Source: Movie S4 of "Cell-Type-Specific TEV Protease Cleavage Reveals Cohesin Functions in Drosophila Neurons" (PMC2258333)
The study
The authors built Drosophila whose only Rad21, the kleisin subunit of the cohesin ring, carries recognition sites for TEV protease. Expressing the protease cuts Rad21, so cohesin can be inactivated at chosen times or in chosen cells.

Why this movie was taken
It is part of the live imaging of dividing embryonic cells after Rad21 cleavage. The mother supplies Gal4 and TEV-cleavable Rad21; the father supplies UAS-TEV, which is switched on with zygotic expression in cycle 14. Epidermal cells of a living embryo are filmed at 22-24°C; those in the upper half of the field have already entered mitosis 14 at the start. Red is His2Av-mRFP1 (histone, DNA); green is EGFP-Cid (kinetochores). Single panel; each frame is a maximum projection of five confocal sections 600 nm apart, 40x objective, one frame every 15 s. The printed clock runs from 0 to 1485 s (about 25 min). No scale bar is visible in the frames supplied.

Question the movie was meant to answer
How do the chromosomes and kinetochores of these cells behave over time after Rad21 cleavage?

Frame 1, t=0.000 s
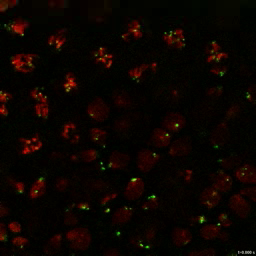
These are epidermal cells of a living fly embryo, around the first division after cellularization. Normally, cohesin rings closed by Rad21 hold sister chromatids together, so that when spindle microtubules attach the two sister kinetochores to opposite poles, the pull is resisted and chromosomes settle into a tight metaphase plate. Separase cuts Rad21 only once all are attached, starting anaphase. Here TEV protease can cut Rad21 without waiting for that signal. The test is whether chromosomes can still align and segregate, and whether the checkpoint, which senses faulty attachment, delays exit from mitosis.

Mitotic cells in the upper field have already condensed their chromosomes: His2Av is bright and resolves into short rods and clumps. Several cells carry these in loose, irregular groups with Cid dots scattered through them and at their edges, rather than a compact plate. This would fit sisters that have lost cohesion, but prometaphase can also look untidy, and one frame cannot show whether the dots are single or paired sister kinetochores.

Many lower cells look interphase, with smooth, dim, rounded nuclei and Cid gathered in one or a few spots, often at the nuclear edge, as expected for clustered centromeres. Smaller bright bodies among them could be nuclei only partly within the thin imaged slab, or abnormal division products.

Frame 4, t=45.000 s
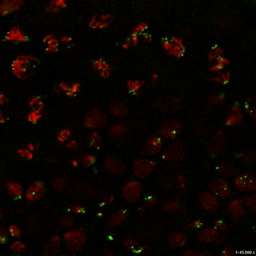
Spindle microtubules are probably moving chromosomes in the upper mitotic cells, but the movements do not gather them into a plate. Near the upper left, one cell's group breaks up over 45 s: a rod reaches out, then lies apart with a Cid dot at its far tip, as if pulled by its kinetochore. Its neighbour shifts most of its chromatin to one side, leaving arms stretched across the cell and a few Cid dots opposite. Another elongated group keeps Cid at both ends with chromatin between, its lower half becoming more compact.

Kinetochores at opposite ends with arms trailing inward fit sisters that have lost cohesion and been drawn to either pole. Normal anaphase would show two matching sets parting together, and these groups look uneven, though untidy prometaphase is not excluded for every cell. The chromosomes remain condensed, so there is no sign of mitotic exit, but 45 s is too short to infer a checkpoint delay. The lower interphase nuclei show no clear change of state.

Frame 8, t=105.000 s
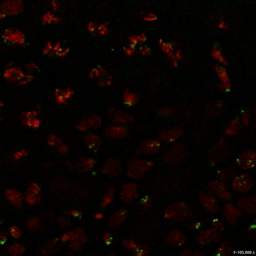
The chromosomes keep moving without settling, and some movements reverse. In the upper-left cell that had sent a rod outward, the rods spread into an open ring by 75 s, then draw back into a ragged row by 105 s. Below, the elongated group loses its two-part form and becomes one cluster, so its earlier shape was not a lasting separation to two poles.

Such wandering suits single sisters: without a partner pulling back, kinetochore attachments lack tension, and Aurora B probably releases them for recapture by either pole. Rotation of the spindle could contribute.

Not every cell reverses. At the lower edge of the mitotic group, one cell's rods, in a C and a smaller clump at 0-45 s, lose their edges from about 60 s and become two smoother, dimmer lobes by 105 s, the first visible mitotic exit. Nearby, chromosome arms that had splayed away from a Cid cap, with a fragment lying apart, draw into a compact body. Near the upper right, one group stretches out, and another becomes two elongated masses with Cid at the outer ends, resembling anaphase.

Chromosomes in most upper cells remain condensed, consistent with an active checkpoint but not yet proof of delay.

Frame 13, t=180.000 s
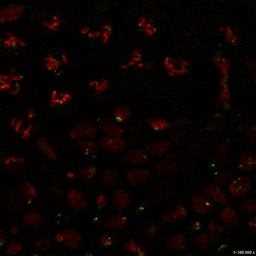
Two behaviours now diverge. Most upper cells still hold condensed chromosomes that move without aligning. One in the middle of the group carries V-shaped chromosomes with Cid at their tips, the shape expected when a kinetochore leads and the arms trail, then regathers into an irregular cluster. At the left edge of the group, a cluster loosens into separate rods. The stretched group noted near the upper right curls into an open arc, so it was not starting anaphase. Such shuffling still fits single sisters being released and recaptured.

A few cells appear to be leaving mitosis. The cell with two masses lengthens, its end Cid groups move apart, and its chromatin turns smoother, yet chromatin and Cid remain between them, as if chromosomes were left behind. Below the mitotic group, a compact body with a Cid cap swells, rounds and dims, suggesting decondensation of a nucleus whose centromeres remain clustered. Probably these cells are simply further along; whether their exit was delayed cannot be judged, since their entry was not filmed.

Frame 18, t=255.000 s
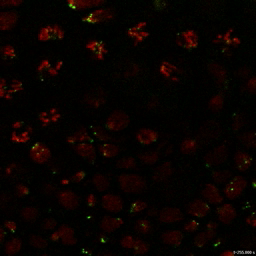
Chromosomes in most upper cells keep being moved without aligning, now over at least 255 s with no loss of condensation. In one cell at the lower edge of the group, the rods part into two facing sets with a clear gap, as at anaphase onset, but the sets stop and close into a rosette of separate rods. Real anaphase would not reverse, so this was probably shuffling of unpaired sisters while the checkpoint stays on. At the left, a rod led by a Cid dot swings out and rejoins its group, while a neighbour still has Cid dots lying apart from its main chromatin.

Two mitotic groups in the middle fade, but probably by leaving the imaged slab, so this is not evidence of exit. The cell with two masses loses its visible chromatin bridge, though Cid dots remain between them; focus may contribute. Just below the mitotic group, a compact body opens into a rounder nucleus with a dark centre, consistent with decondensation and perhaps a re-forming nucleolus.

The cell whose rods had smoothed into two lobes completes its exit: the lobes merge into one elongated mass and round up by 240-255 s into a nucleus with several Cid dots. One Cid dot stays outside it, so a kinetochore, probably with its chromosome, may have been left out.

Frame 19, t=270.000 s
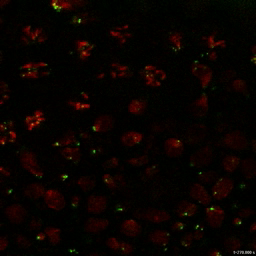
Most upper cells remain in mitosis with unaligned chromosomes. The whole field is displaced sideways by the same amount and changes depth within these 15 s, probably because the stage was repositioned, so some apparent rearrangements are different slices of the same cells. That shift helps in one way: the two middle mitotic groups that had faded reappear as condensed rods with Cid dots, supporting the earlier reading that they had left the imaged slab and not exited mitosis.

In a cell near the left, the scattered clumps now appear as two rows of extended arms, with Cid dots at both ends and between the rows. Arms drawn out along one axis, with kinetochores at opposite ends and others mid-cell, fit single sisters pulled toward either pole, probably along the spindle. The former rosette below now looks like a compact, irregular cluster.

In the cell with two masses, the facing sides now taper toward a Cid dot between them. The earlier loss of its bridge was therefore probably focal, and chromosomes may still lag there.

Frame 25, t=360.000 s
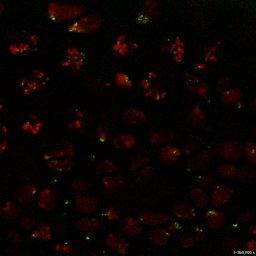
The spindles in most upper cells keep redistributing their chromosomes, and after 360 s these cells still show condensed chromosomes and no lasting plate. The cell with two rows of arms breaks into clumps by 315 s, partly regains its rows at 345 s and is ragged again by 360 s, so that arrangement was transient. The former rosette at the group's lower edge reopens into rods with Cid at its margin, so its compaction was not a settled state either. Such repeated loss of order fits unpaired sisters that cannot hold tension, with the checkpoint probably still active.

One middle cell gathers its chromatin into a mass with Cid on one side, while a small piece stays far off on the other: probably chromosomes drawn unequally to the poles.

The cell with two masses now has rounder, smoother, dimmer chromatin, supporting exit, with a Cid dot still beside the gap. The tissue changes depth around 345 s, so smaller differences in nuclear size are uncertain.

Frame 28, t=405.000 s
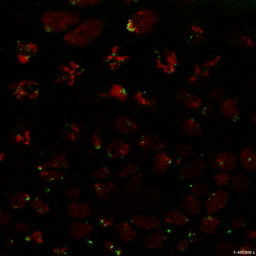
Most upper cells remain in mitosis at 405 s, with motors and microtubules still rearranging condensed chromosomes without making a plate. In one upper cell, a compact cluster opens progressively into a U, with several Cid dots at or beyond the tip of one arm, as expected if kinetochores are being drawn toward a pole with chromatin trailing. Its neighbour spreads into a star, with Cid mostly toward the middle and arms pointing outward. The cell to the left turns its ragged row into an open ring.

The middle cell with unequal chromatin now differs from these. Its large mass becomes smoother and tapers toward the stray piece, now a faint smear, while Cid stays clustered on the opposite face. Chromatids gathered at one pole, with arms trailing, would fit an unequal anaphase and perhaps early exit, but a second pole's set is not visible.

Tissue drift brings large, smooth nuclei and further mitotic groups into view, so their appearance is not new entry into mitosis.

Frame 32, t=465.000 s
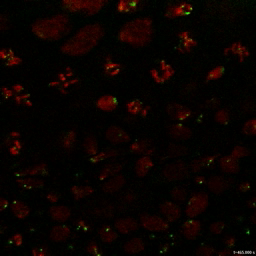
Another cell now probably leaves mitosis, and this time the change is visible from rods to a smooth mass. In the cell at the right of the mitotic group, rods strung across the cell separate: one part is drawn within about 45 s into a smooth, tapered mass with Cid at its outer end, while the other fades, perhaps out of the slab. Kinetochores leading at one pole with arms trailing fit an anaphase-like poleward pull, in chromosomes that never formed a visible plate. The checkpoint has probably been satisfied or overridden there, letting Cdk1 activity fall; without it, Aurora B may stop releasing attachments, so poleward movement is no longer reversed.

The middle cell supports this: its mass absorbs the tail and rounds into a smooth oval with a Cid cap, consistent with a re-forming nucleus.

Its other neighbours still shuffle condensed chromosomes. The U closes by 435 s and reopens, the ragged ring at the left breaks into scattered clumps, and a cluster beside the middle cell opens into a ring with one clump apart.

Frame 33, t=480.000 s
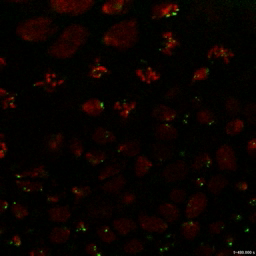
Most upper cells remain in mitosis, and microtubules can rearrange their chromosomes within a single 15 s interval. Beside the middle cell, the ring breaks into a branched group: the clump that lay apart is no longer separate, and Cid dots sit beyond the arms on one side. The U-shaped cluster tightens into a W, with a faint Cid spot well away from its chromatin. To their left, scattered rods stay condensed, and one still reaches outward with Cid at its tip. These changes fit single sisters continuing to switch attachments, with the checkpoint probably still on.

The two cells thought to be exiting do not return to rods. The middle cell keeps its smooth oval and Cid cap. The cell at the right keeps a compact mass with Cid at its outer end, but a few dots now show on its trailing side, so some kinetochores may not have reached that pole.

The upper cells are displaced sideways by about the distance the lower ones moved one frame earlier, so the stage probably moved while the field was being scanned. The tissue is not shearing, and shifts of whole cells are not chromosome movements.

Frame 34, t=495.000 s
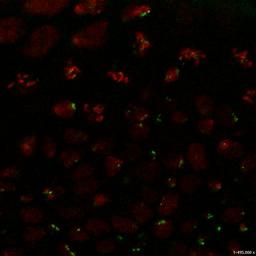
Spindle forces are still redistributing condensed chromosomes in most of the upper mitotic cells. Beside the middle cell, the branched group comes apart within 15 s into separate clumps with gaps between them, so its gathering at 480 s was brief. The former W flattens into a short, uneven row with a small loop in it, while a faint Cid spot still lies well off to one side. That row resembles a plate, but the stray kinetochore and this cell's earlier reversals argue against stable alignment. Both changes fit single sisters that cannot keep balanced attachments; changes in tilt or depth may contribute.

The two cells thought to be exiting hold their state: the middle cell keeps its smooth oval and Cid cap, and the cell at the right keeps its compact mass, with two Cid dots still on the trailing side.

The whole field, lower region included, has shifted together, so the condensed groups appearing at the right edge were brought into view and did not newly enter mitosis.

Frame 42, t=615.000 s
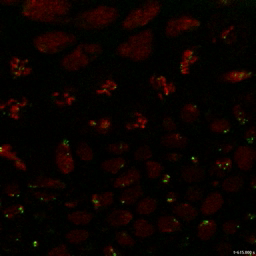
Two more cells probably leave mitosis. Near the right of the mitotic group, a star of separate arms draws out by about 555 s into a bar, then by 615 s into a smooth, tapered mass with Cid at one end and dots along it. At the left edge of the group, a cell with condensed rods at 510-555 s spreads them by 570 s, and by 615 s they form two smooth lobes joined by a neck, with Cid at one end and in the neck. Neither change has reversed, and both fit chromosomes stretched poleward without a lasting plate as Cdk1 activity falls.

Most neighbours stay condensed and unaligned. The short row with a loop breaks up by about 525 s, briefly forms two sets of rods, then regathers into a branched cluster, confirming that it was not a stable plate.

Above them, a large interphase nucleus comes into the slab from its Cid-bearing end, as its neighbours did earlier, so its growth and dimming are not decondensation.

The middle cell was less settled than I described: a small Cid-bearing clump now lies beside its main mass, opposite the former cap, probably a missegregated piece that could form a micronucleus. The tissue changes depth around 600 s, so the cap's loss and the neighbouring exiting mass's disappearance may be focal.

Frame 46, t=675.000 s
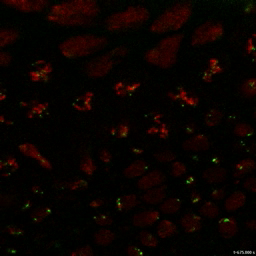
Microtubules are still pulling chromosomes apart in most upper mitotic cells, which remain condensed and without a plate at 675 s. Beside the middle cell, the cluster opens into a bent chain by 630 s, then an arm stretches toward a lone Cid dot. By 675 s a small group of chromosomes near that dot lies apart from the rest, probably because its kinetochores are drawn toward one pole. In the cell above, a rod trails a Cid dot at its outer tip through 660 s. The formerly looped row parts into two clumps by 645 s but draws closer again by 675 s, so this was not anaphase.

The exiting cells do not return to rods. The tapered mass at the right appears rounder, consistent with nuclear re-formation, though it nears the field's edge. The middle cell's small Cid-bearing clump stays separate for the full minute, strengthening the micronucleus interpretation. The left-edge cell keeps its two smooth lobes, and the narrow bridge of chromatin between them persists, so chromosomes probably lag between its poles.

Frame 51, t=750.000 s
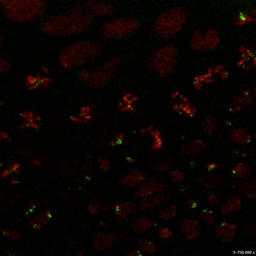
Most upper cells are still held in mitosis by what is probably an active checkpoint. Over 12.5 min, their chromosomes have stayed condensed without a lasting plate. In this study's control embryo, which lacks the protease, cells gather their chromosomes into a plate and pass from condensing chromosomes to anaphase in about 3-4 min, so this now supports a real delay.

Beside the middle cell, the small group near the lone Cid dot rejoins the rest by 705 s, parts again by 720 s and ends in one bent bar at 750 s, yet the dot stays apart. The upper neighbour packs into a slanting bar at 720 s, then opens into branched arms. To its right, another bar loosens into separate rods, with Cid dots scattered among them. Toward the upper right, a cluster stretches into a long chain. Compaction followed by dispersal again fits unpaired sisters that cannot sustain tension.

The middle cell keeps its Cid clustered and its small clump separate. Its chromatin shrinks as the two-lobed mass at the left vanishes, so changing depth probably explains both losses.

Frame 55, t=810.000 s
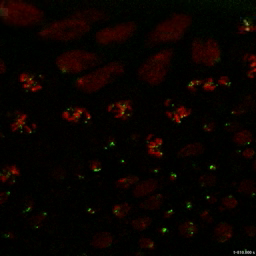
Spindles in the upper mitotic cells are still pulling individual chromosomes away from their groups, and no plate or coordinated anaphase follows. In the cell beside the middle cell, the bent bar breaks by 765 s: a small clump behind the lone Cid dot parts from the main mass, its third such separation, then fades by 810 s, perhaps out of the slab, as the main mass opens into rods with Cid among them. In the neighbour above, one rod with Cid at its tip stays apart while the rest compacts. The long chain at the upper right divides into three clumps, with Cid at both ends. Three unequal groups fit uncoordinated single sisters, not two matching sets.

The middle cell's chromatin disappears while its Cid cluster persists. Several lower nuclei likewise reduce to Cid spots, so the slab probably now cuts their centromere-bearing, apical ends; this is not chromatin loss. The large, smooth nuclei above remain interphase; they are probably amnioserosa, which normally does not enter mitosis 14.

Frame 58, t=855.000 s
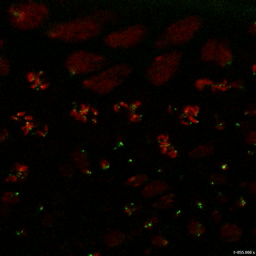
Single chromosomes, or small sets of them, are still being pulled out of their groups, again without a plate or paired separation. In the cell above the middle cell, a compact cluster releases a Cid-bearing clump on one side by 825 s, and by 840 s the clump lies clearly apart. By 855 s chromosomes bridge that gap in an arc while the remaining mass splits into upper and lower parts. Departure and reconnection within 45 s fit unpaired sisters losing one attachment and being recaptured. The leftmost cell scatters further, into three uneven groups.

The cell to the right keeps its outlying rod and Cid dot, while its main mass opens into a ring. Below it, condensed arms stay stacked in a bar with Cid along its middle, plate-like but ragged.

The long chain's clumps merge into a smoother strand as its Cid and one end fade; this could be early exit or a change in depth. The middle cell still shows only Cid, so its state cannot be judged.

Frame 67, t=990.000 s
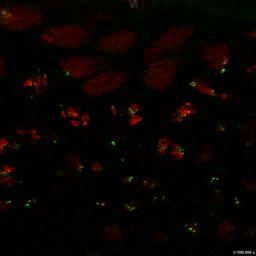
Most upper cells remain in a mitosis that spindle forces cannot resolve: at 16.5 min their chromosomes are still condensed, with no lasting plate. The cell with the stacked bar loosens from about 870 s and parts into two clusters by about 915 s, which stay apart through 990 s, with Cid mainly along the outer side of one but within the other. This resembles anaphase, but similar partings have reversed, so it may only be unpaired sisters drawn unevenly to two poles. In the cell above the middle cell, the arc collapses into a column by 930 s, then a rod lies apart at 990 s. Its right neighbour's ring packs into a ragged, slanting bar.

The former long chain becomes smooth and is probably leaving mitosis. By 990 s it shows a tapered mass with Cid at both ends and, beyond it, a small clump on a dim extension of chromatin in line with it. A Cid dot marked the extension's far end from about 915 s. Its earlier Cid loss was therefore probably focal, and part of its chromatin, drawn toward the other pole, probably lies out of the slab.

In the leftmost cell, one small group stays apart and its chromatin fades while its Cid remains, probably through changing depth.

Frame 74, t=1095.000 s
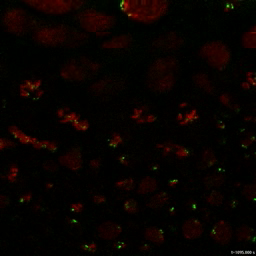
Several more spindles now draw their chromosomes out along one axis, though other upper cells still hold condensed, unaligned chromosomes at 18 min. In the leftmost cell, scattered groups line up by 1050 s and become a long, smoother strand by 1065-1095 s, with Cid along it and at one end. Much longer than a plate, it resembles the stretched bars that preceded earlier exits, so falling Cdk1 activity is possible.

The cell with two clusters keeps them apart: a thin link at 1005-1020 s coincides with a change of depth, and the gap is clear again by 1035 s. One cluster is by now smoother, with Cid at its outer end, while the other stays ragged. Unlike earlier partings this one has lasted about 3 min without reversing, so it is probably an unequal poleward separation as exit begins.

The former long chain shows two smooth, dim ovals end to end, the second with Cid at its outer end, once the depth shift reveals what had looked like a small clump. Its chromatin was therefore probably drawn to both poles in masses of broadly similar size; whether the sets match cannot be told.

Elsewhere shuffling continues: the upper-left group opens into a ring, and an arc closes into a ragged row.

Chromatin reappears beside the middle cell's Cid and in many lower nuclei, confirming that its loss was focal. A small Cid-bearing body still lies apart from the middle cell's main mass.

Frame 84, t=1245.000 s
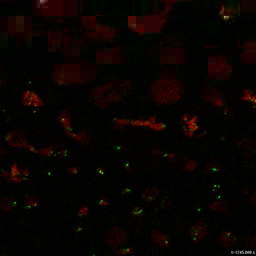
Several cells now leave mitosis after a long delay, without having sorted their chromosomes into two clean sets. The leftmost cell's strand, already stretched at 1095 s, turns smoother by 1170 s. By 1245 s it forms two dim, rounded lobes joined by a thin neck, one with a dark centre, as nuclei re-form. Its upper neighbour goes faster: a branched cluster becomes a smooth bar in about 75 s, then two lobes with a narrow waist. The cell with two separate clusters rounds them into two smooth masses by 1170-1230 s, with Cid at the outer end of one and a dot between them, before the field changes depth.

Cid dots remain along both necks, so some kinetochores did not reach a pole. Probably, falling Cdk1 activity ends the release and recapture of single sisters, freezing them along the spindle as they decondense. A cleavage furrow may pinch the necks, but no membrane is labelled. The two-lobed mass seen at 675 s was probably a similar product.

To the right, a ragged row draws out by 1245 s into a long strand with Cid at both ends, probably another exit beginning. The upper-left and upper-right groups remain condensed and unaligned, so exit is not synchronous.

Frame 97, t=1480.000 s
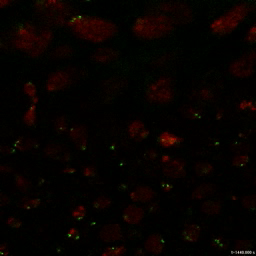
By 1440 s on the printed clock, most of the remaining delayed cells are leaving mitosis, still without a lasting plate or two clearly matching chromosome sets. The upper-left cell's cluster opens into a ring by 1275-1305 s, is already drawn out when it returns to the slab at 1350 s, and becomes two smooth lobes with a beaded neck carrying Cid. At the lower left, another cell packs its chromosomes into a compact, plate-like block at 1290-1305 s with Cid off to one side; by 1350 s it is a tapered strand with Cid along it and at one end, then fades, partly perhaps by depth.

The upper-right cell first shuffles, with a Cid-led rod lying apart at 1275-1305 s. Its Cid then gathers mainly on one side by 1380 s, arms trail opposite, and the mass smooths into a teardrop, fitting poleward pull no longer reversed as Cdk1 activity falls.

The long strand becomes two lobes by 1320-1335 s, with Cid at both outer ends and along its neck, and its thicker end probably becomes the round nucleus now in its place. Earlier two-lobed products give way to dim, rounded nuclei whose necks are no longer visible, though depth also changed. A cell at the right edge remains condensed, so exit stays asynchronous. The checkpoint thus probably delayed these cells for over 20 min without blocking them permanently; satisfaction and slippage cannot be distinguished here.

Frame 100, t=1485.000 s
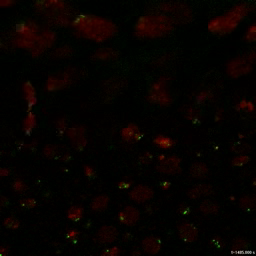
The last delayed cells continue leaving mitosis, and their chromatin stays in the smooth masses it has formed and does not return to rods. In the left-hand two-lobed cell, the bead in the neck joins the upper lobe, leaving a thinner link between the lobes. Cid still marks the upper lobe's outer end; the two markers blend in the compressed image at the link and the lower tip, so kinetochores cannot be placed there now. The link itself persists, so some chromatin still lies between the poles and equal segregation is unlikely.

The teardrop draws in its tail and becomes a compact oval, as expected when a nucleus re-forms. Cid dots now lie along it, including toward the former trailing side, so its kinetochores were less one-sided than I described. A Cid-bearing clump now shows beside the neighbouring round nucleus, possibly a missegregated piece, though changing depth could have revealed it.

The cell at the right edge still holds bright, condensed clumps. Across the movie, cells without intact Rad21 probably kept the checkpoint active but lacked the sister cohesion needed to satisfy it normally, then exited at different times.

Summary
Cohesin normally holds sister chromatids together, so bipolar spindle pulling creates tension, chromosomes align, and the checkpoint permits anaphase. Here TEV protease is expected to cut Rad21 in advance. At 0 s, upper epidermal cells already hold condensed chromosomes in loose groups with scattered Cid dots. Through about 1000 s, most keep rearranging them: rods led by Cid move out and return, rings open and close, and some apparent two-set partings reverse (255 and 645-675 s). No lasting plate forms. This fits single sisters that attach, lose tension, are released and are recaptured, with the checkpoint probably delaying exit.

Exit is staggered. A few cells smooth their chromatin within the first 60-180 s, others by about 405, 465, 615 (two cells) and 990 s, and most of the remaining ones between about 1065 and 1485 s, often as unequal masses or two lobes joined by a neck. One cell at the right edge is still condensed at 1485 s. Many lower nuclei stay interphase, as do large upper nuclei, probably amnioserosa.

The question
After Rad21 cleavage, chromosomes stay condensed and are shuffled individually or in small groups, with Cid often leading. They never hold a plate or separate as two clearly matching sets, although in a few cells two masses do move apart and stay apart (from about 915 s in one). Many cells finally decondense with chromatin and kinetochores still between the poles.

The movie answers this clearly for chromosome movement (0, 270, 495 and 855 s) and partly for exit (60-255 and 1245-1485 s). Mitotic entry was not filmed, so delays are minimum estimates; in the study's separate control movie, cells form a plate and go from condensing chromosomes to anaphase in about 3-4 min. Drift, stage shifts and changing depth interrupt tracking. Single versus paired Cid dots are not resolved, and cleavage, checkpoint and Cdk1 activity are inferred.

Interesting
1. Exit times differ by more than 15 min between neighbours. Cells may differ in entry time, TEV level or checkpoint strength. The asynchrony is fairly certain, its cause is not. Film from nuclear envelope breakdown with Mad2 and cyclin B reporters, and repeat in *mad2* mutants.

2. Shuffling gives way to persistent stretching just before chromatin smooths. Falling Cdk1 activity may stop Aurora B from releasing attachments. In mouse oocytes and zygotes, non-degradable cyclin B lets the checkpoint switch back on after cohesin is cleaved (PMC3969274), so Cdk1 decline may also be what makes exit one-way here. The sequence is seen in several cells (moderate confidence), the mechanism is a guess. Image cyclin B and Aurora B with tubulin, and add an Aurora B inhibitor or non-degradable cyclin B.

3. Cid stays in one or a few clusters in many lower interphase nuclei, as it also does in control nuclei. If Rad21 is cut there too, centromere clustering may not need continuous cohesin. Confidence is low, because cleavage there is unverified and these cells may not all be at the same stage. Stain for intact Rad21 and count Cid clusters against uncut controls at matched stages.

